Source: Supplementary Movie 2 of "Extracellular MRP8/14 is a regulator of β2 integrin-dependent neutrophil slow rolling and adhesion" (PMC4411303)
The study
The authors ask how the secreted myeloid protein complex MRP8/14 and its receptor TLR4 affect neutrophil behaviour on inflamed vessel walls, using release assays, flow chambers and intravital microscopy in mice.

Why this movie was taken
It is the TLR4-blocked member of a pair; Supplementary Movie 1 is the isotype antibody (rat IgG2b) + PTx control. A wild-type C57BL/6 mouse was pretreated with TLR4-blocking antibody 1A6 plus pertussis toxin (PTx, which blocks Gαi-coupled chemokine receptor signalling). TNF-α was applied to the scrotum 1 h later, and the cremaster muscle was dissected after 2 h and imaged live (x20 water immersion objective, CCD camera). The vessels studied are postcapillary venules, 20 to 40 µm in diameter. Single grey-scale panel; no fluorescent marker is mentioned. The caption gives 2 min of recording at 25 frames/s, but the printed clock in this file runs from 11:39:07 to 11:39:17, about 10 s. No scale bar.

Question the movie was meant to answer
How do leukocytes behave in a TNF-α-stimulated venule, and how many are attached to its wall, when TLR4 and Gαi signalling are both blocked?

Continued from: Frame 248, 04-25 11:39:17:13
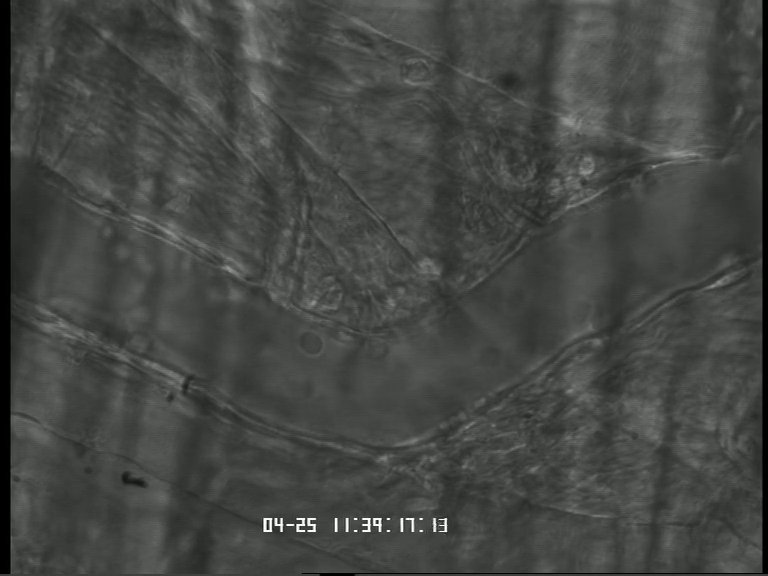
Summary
In this TNF-α-inflamed venule, the endothelium captures leukocytes from the blood, probably through E- and P-selectin. Most roll slowly, and a few arrest, probably through β2 integrins binding ICAM-1. PTx should remove the chemokine-Gαi route to integrin activation and 1A6 blocks TLR4, so any adhesion left must use another route or incomplete blockade. From 11:39:07 to 11:39:17, one round leukocyte at the bend kept its place relative to the tissue without visible spreading, and so did a smaller neighbour. About ten other leukocytes rolled from the straight stretch through the bend, mostly at 2 to 5 µm/s if a cell is 7.5 µm across. A darker cell near the outer wall crept at about 0.5 µm/s until about 11 s, then rolled at about 4 µm/s. A faint cell starting behind it came alongside at about 10 to 12 s, passed it, and pulled ahead with a skip at about 15 s. Another cell rolled along the inner wall, stopped against the arrested cell from about 11:15 to 12:5, and left; probably the same cell then rolled on beyond the neighbour until about 14 s. The bend gained no lasting adherent cell.

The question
The movie partly answers the question. With both pathways blocked, leukocytes still interact with the wall abundantly, but mainly by slow rolling; only two clearly resolved cells stay attached for the whole 10 s, with a few small or blurred fixed bodies that cannot be identified. In the isotype + PTx control movie, also about 10 s long, about 15 cells roll and about six stay fixed along the wall. Rolling there is similar or slightly slower, roughly 1 to 5 µm/s. Fewer attached cells and slightly faster rolling under TLR4 blockade would fit a role for TLR4 in integrin braking. However, this is one venule of each, with different shape and probably different flow, the counts are by eye, and 10 s is shorter than the roughly 30 s often required to score adhesion. Neither movie alone shows that TLR4 blockade caused the difference. That needs several venules with matched flow and leukocyte counts. The persistence of slow rolling fits the known E-selectin to PSGL-1 pathway through Src kinases and Syk, which activates LFA-1 (PMC9025114).

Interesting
First, the arrested leukocyte stays round for 10 s. Integrin-mediated arrest may be separated here from spreading and crawling, perhaps because Gαi signalling is blocked. I am confident of the roundness, but not of the cause. Longer recording with labelled neutrophils, with and without PTx, would test it.

Second, two cells come close to arrest and then let go: the newcomer stops beside the arrested cell for a little over 1 s, and the darker cell nearly halts for about 4 s before rolling again as another cell passes it. Blocking TLR4 may leave cells able to slow but less able to complete integrin activation, or such pauses may be ordinary in any inflamed venule, with contact between cells starting or ending them. The stops and restarts are clear, but the cause is a guess. Measuring pause lengths in many venules, with and without 1A6, and with L-selectin blocked, would test it.

Third, large rounded profiles lie in the tissue outside the inner wall, one beside the bend, and stay there throughout. They could be mast cells, macrophages or leukocytes that had already emigrated. Their persistence is clear, but their identity is a guess. Staining for avidin, CD206 and Ly6G would identify them, and imaging before TNF-α would show whether they were resident.

